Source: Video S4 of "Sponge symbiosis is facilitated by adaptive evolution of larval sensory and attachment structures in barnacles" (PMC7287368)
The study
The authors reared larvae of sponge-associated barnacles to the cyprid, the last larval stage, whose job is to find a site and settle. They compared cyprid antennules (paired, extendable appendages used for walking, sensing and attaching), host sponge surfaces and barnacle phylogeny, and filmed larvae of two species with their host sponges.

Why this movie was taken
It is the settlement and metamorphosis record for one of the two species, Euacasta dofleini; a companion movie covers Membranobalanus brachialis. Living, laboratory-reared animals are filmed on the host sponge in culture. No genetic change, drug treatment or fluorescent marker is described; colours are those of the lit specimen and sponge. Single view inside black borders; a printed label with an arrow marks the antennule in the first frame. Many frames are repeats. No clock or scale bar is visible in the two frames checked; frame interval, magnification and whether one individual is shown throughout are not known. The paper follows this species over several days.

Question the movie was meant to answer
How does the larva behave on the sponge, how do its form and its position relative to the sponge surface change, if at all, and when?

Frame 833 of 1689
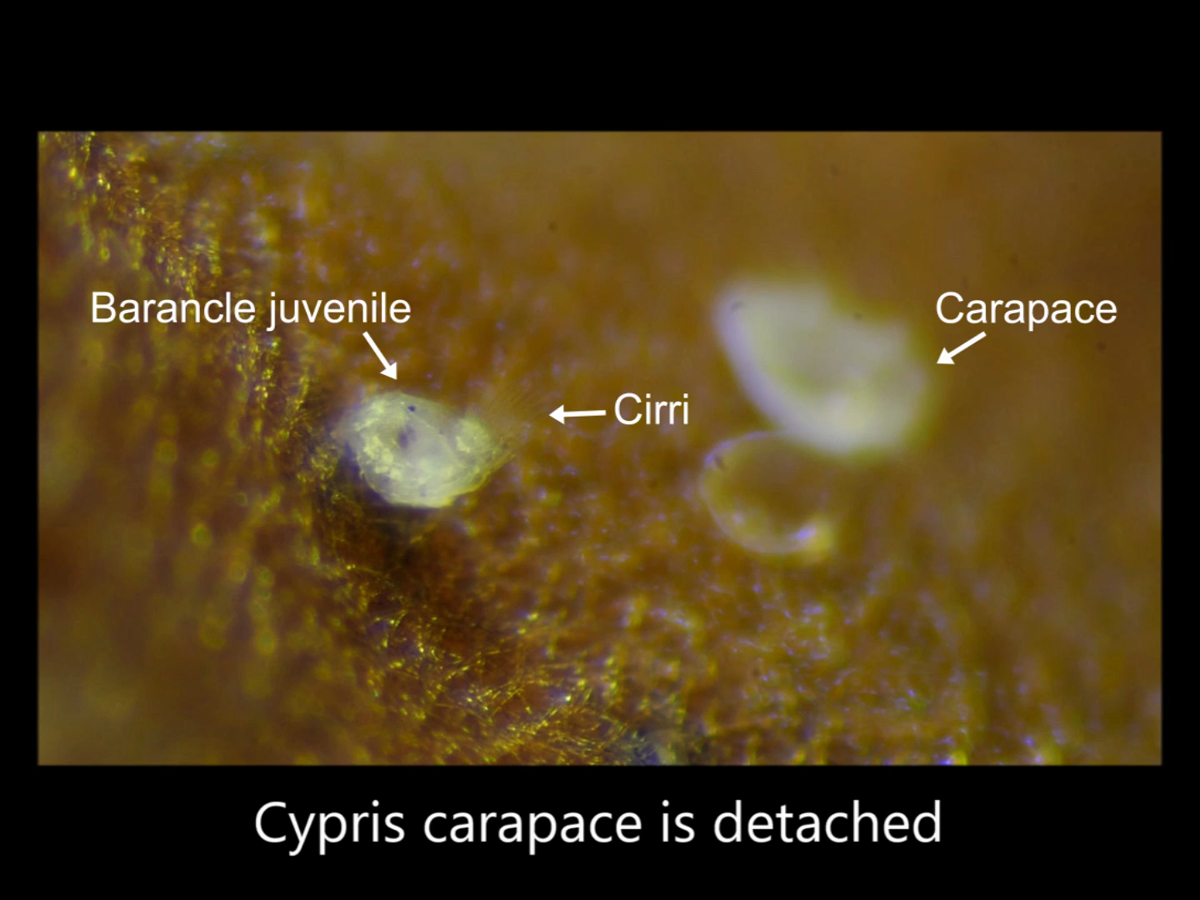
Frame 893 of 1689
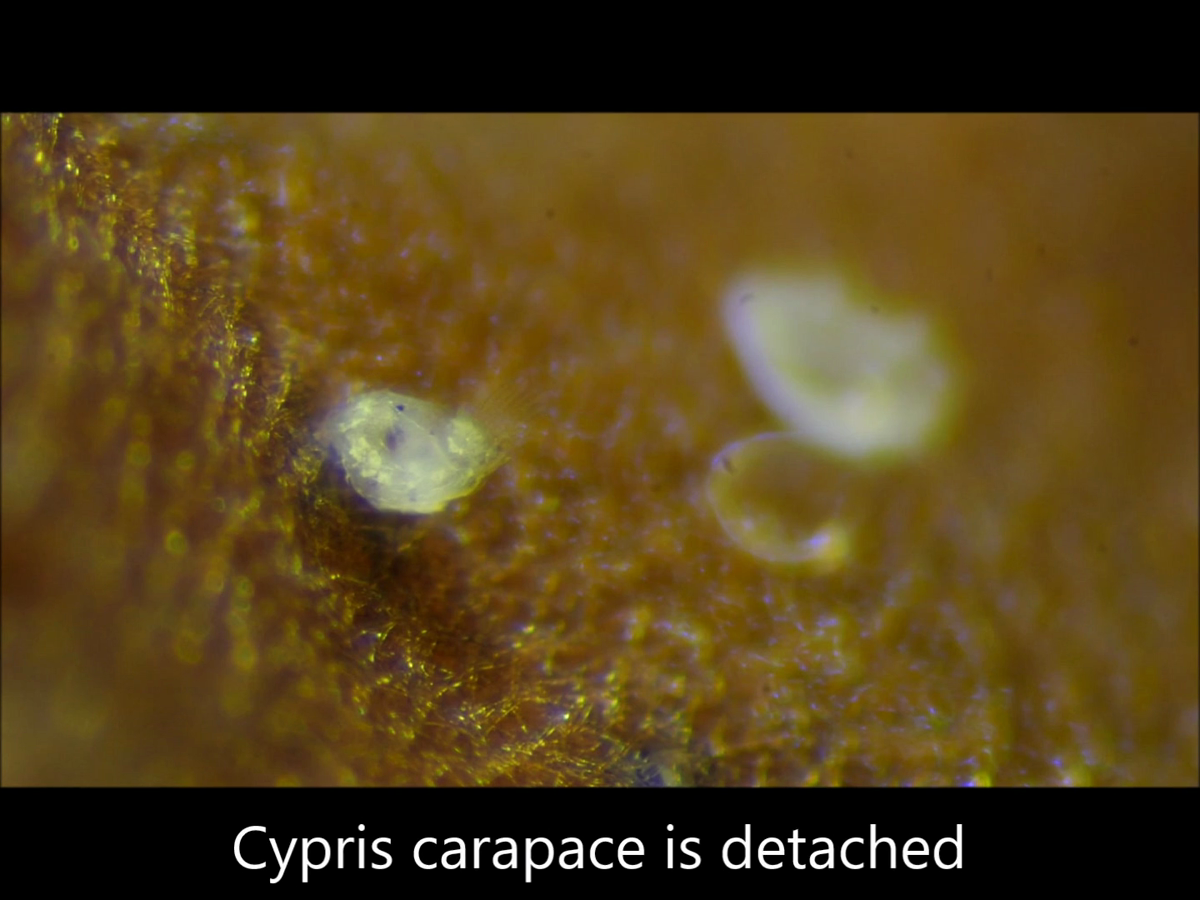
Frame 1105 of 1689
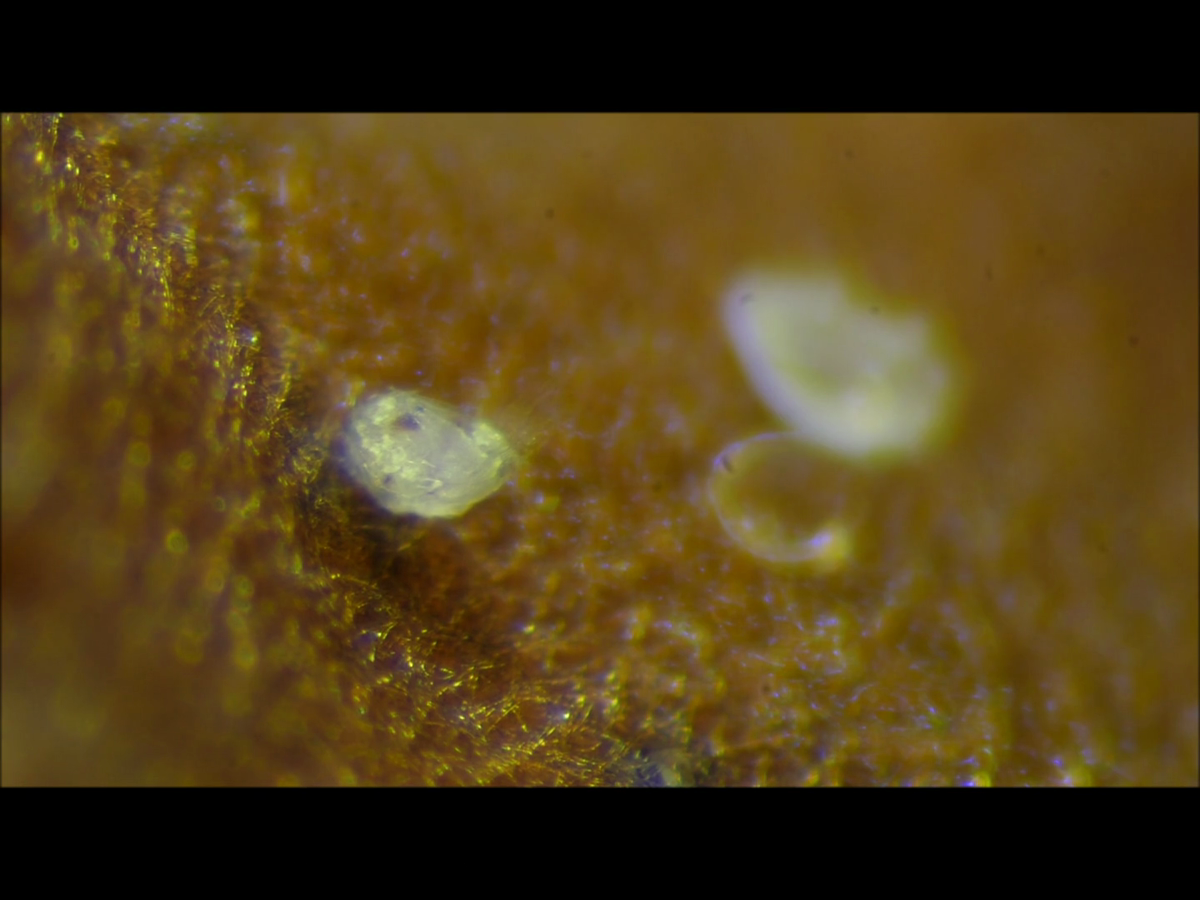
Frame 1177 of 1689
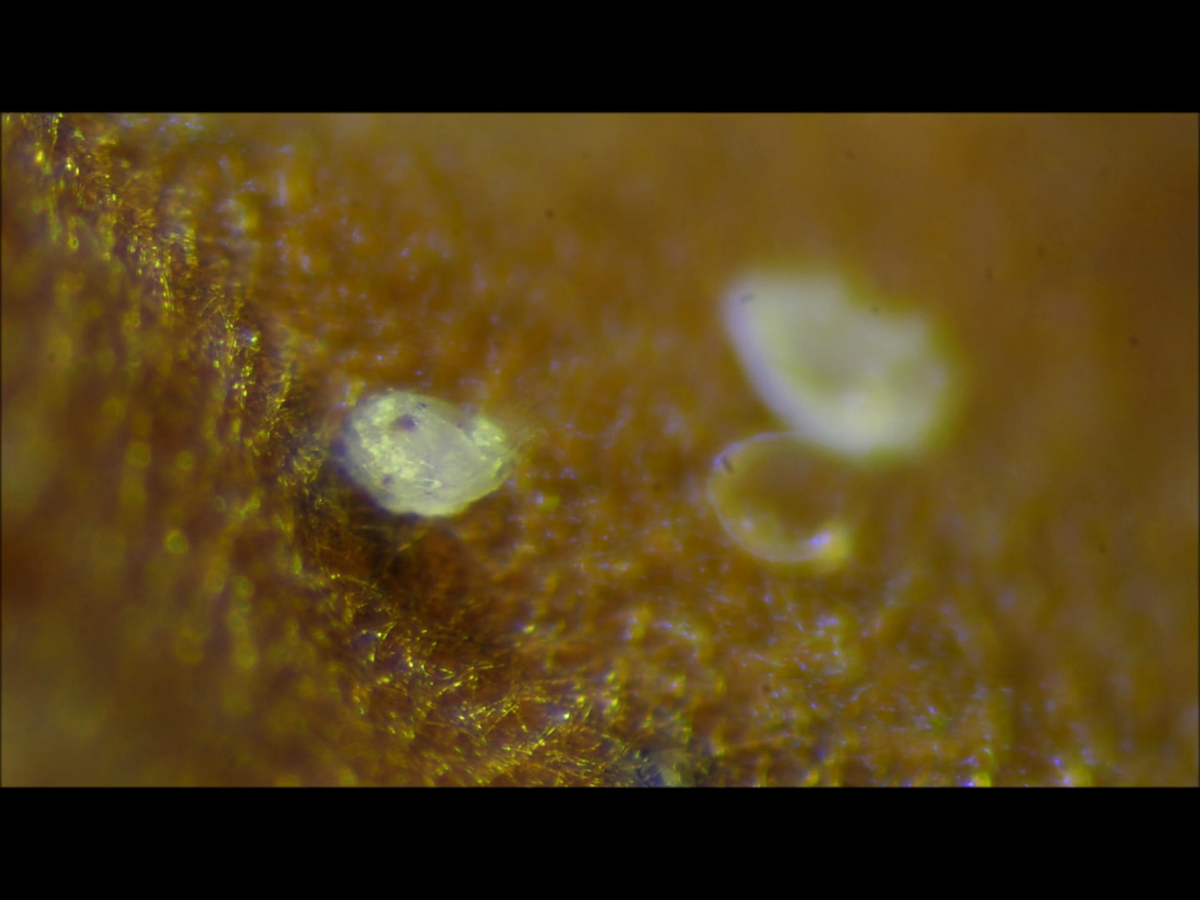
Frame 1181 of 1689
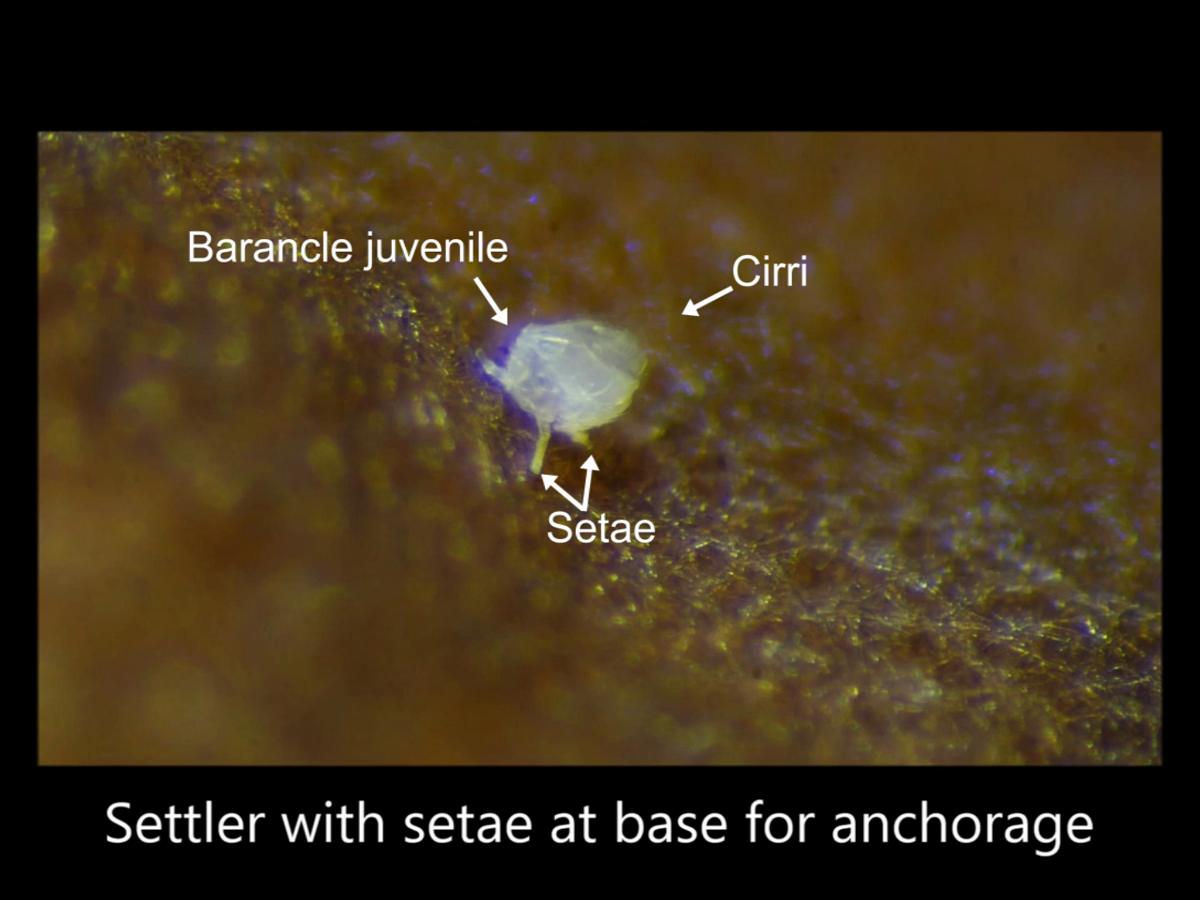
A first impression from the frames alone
A dark hollow lies in the sponge at the juvenile's base in two separate views. Seen: in the view with the cast carapace, the juvenile borders a dark depressed patch of sponge. In the later view a dark patch again lies at its base, between the stout rod and the shorter projection. No such patch is evident at the cyprid's front in frames 573-829, although that view is much dimmer and differently lit. Inference: the larva may have chosen an existing pore or pit, or the sponge may be thinning, retracting or dying locally under the settler. Local tissue loss would let a juvenile that moults on the surface become embedded later without penetrating by antennule. A shadow or natural surface relief is the ordinary explanation, and a smaller dark pore lies elsewhere on the sponge in the later view.

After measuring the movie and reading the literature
Dark patch beside juvenile barnacle is mostly shadow
The dark patch in the sponge beside the young barnacle is really in the pictures, but in the first of two views its edges moved with the animal in 4 of 4 turns, as a shadow would, and neither view shows that the sponge is being hollowed or killed.

Euacasta dofleini settles on a sponge, moults on its surface and only later becomes enclosed. If the sponge thinned under it, that could explain how it sinks in. The first reader saw a dark hollow beside the juvenile in two views and proposed a chosen pit or tissue loss, with shadow as the ordinary alternative.

The decisive test, relighting the same spot or sectioning the sponge, cannot be run from this movie. The darkest core is never lit, so its depth and tissue are untested.

The darkness itself is seen in 2 of 2 juvenile views and is the darkest local spot on the sponge in each. It spans about 1.6 by 0.7 body lengths in the carapace view but only about a quarter of a body length in the later one. The cyprid frames show no match, in different light.

The movie holds a partial shadow test: the animal moves and the sponge does not. In the carapace view, all 4 of 4 body swings shift both long edges of the patch in opposite directions, including when the swing reverses. One edge against the other gives r = -0.98, with changes of 3.5-17%, while control spots vary by less than 1%. The bands lie well beyond the body outline. A pit or lesion would not do this. Passing shadow also reddens the sponge, so brown colour need not mean different tissue.

The later view is weaker. A zone beside the core brightens in one final turn, but before it the whole-body correlation disappears (r = -0.16) and the cirri do not explain 5 short dips. Only the body's upper tip still follows it (0.75, null maximum 0.43). The core stays dark in both views, which fits umbra or a real depression. It is also much darker than the moving edges.

The paper's Figure 4 shows unmarked dark areas below and right of the animal from about one day. Its text says juveniles are eventually overgrown, so embedding does not require tissue loss. Of 3 other movies, none shows an E. dofleini juvenile. The nearest opened paper, on a fire-coral barnacle, documents host necrosis around settlers (PMC9254672); this movie does not show that in sponge.

Conclusion, for the one or more juveniles in these two views only: the patch is real, shadow is its likely main cause in the first view and a probable part of it in the second, and the tissue-loss reading is unsupported.

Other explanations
1. Existing pit, pore or trough contributing to the core: about 30% in the rod view, about 10% as main cause in the carapace view. For: the rod-view core is compact, brown and nearly steady; smaller dark spots occur elsewhere. Against: no such pit is visible before the moult, though light and orientation differ.
2. Local sponge thinning, retraction or death: about 4%. For: clear only after settlement; dark areas also appear in Figure 4 a4-a6. Against: long edges move with the animal in 4 of 4 swings, the measured dark area is smaller at the later stage, fibres persist over part of it, and the paper reports later overgrowth. None of these inspects the tissue under the core.
3. Display, compression or splice artefact: below 2%. Few repeated frames (6 of 94 and 4 of 147), and background flicker is only 0.4%.

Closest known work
PMC7287368 (source, opened in passages): same animals and images; overgrowth of E. dofleini, possible dissolution by M. brachialis; no hollow reported.
PMC9254672 (opened in passages): the nearest to the first reader's idea. A settling fire-coral barnacle provokes host necrosis, then tissue regrowth on or around the juvenile. Same idea of local host damage before embedding; different host, with a staged series. What would be new is the same in a sponge, and this movie does not show it.
PMC10267106 (opened in passages): coral engulfs the settled cyprid and a hole forms above it; different host and process.
Searches on barnacle-sponge settlement and sponge retraction gave no closer case; titles and openings only. Nothing is left as new.

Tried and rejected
Colour as a sign of altered tissue: rejected, since other dark spots and passing shadow also redden. Focus band as a relief map: inconclusive, the body blocks the key place. Shrinkage of the patch between views: not decisive, pose and light may differ. Core brightness against total body brightness: weak (0.27 and -0.22). Correlation with body motion alone: not sufficient, because distant control boxes in the carapace view also reached 0.78-0.86 at small amplitude, and after background division two to three control spots still gave |r| 0.46-0.73 at relative SD below 0.009; amplitude and opposite edge signs carry the claim. Rod view: an earlier whole-body r of 0.91 turned out to depend on one turn, and one control box at (700,200) reaching 0.99 overlaps moving parts. Cirral beating as cause of the rod-view dips: not supported (r = -0.34, null maximum 0.35).

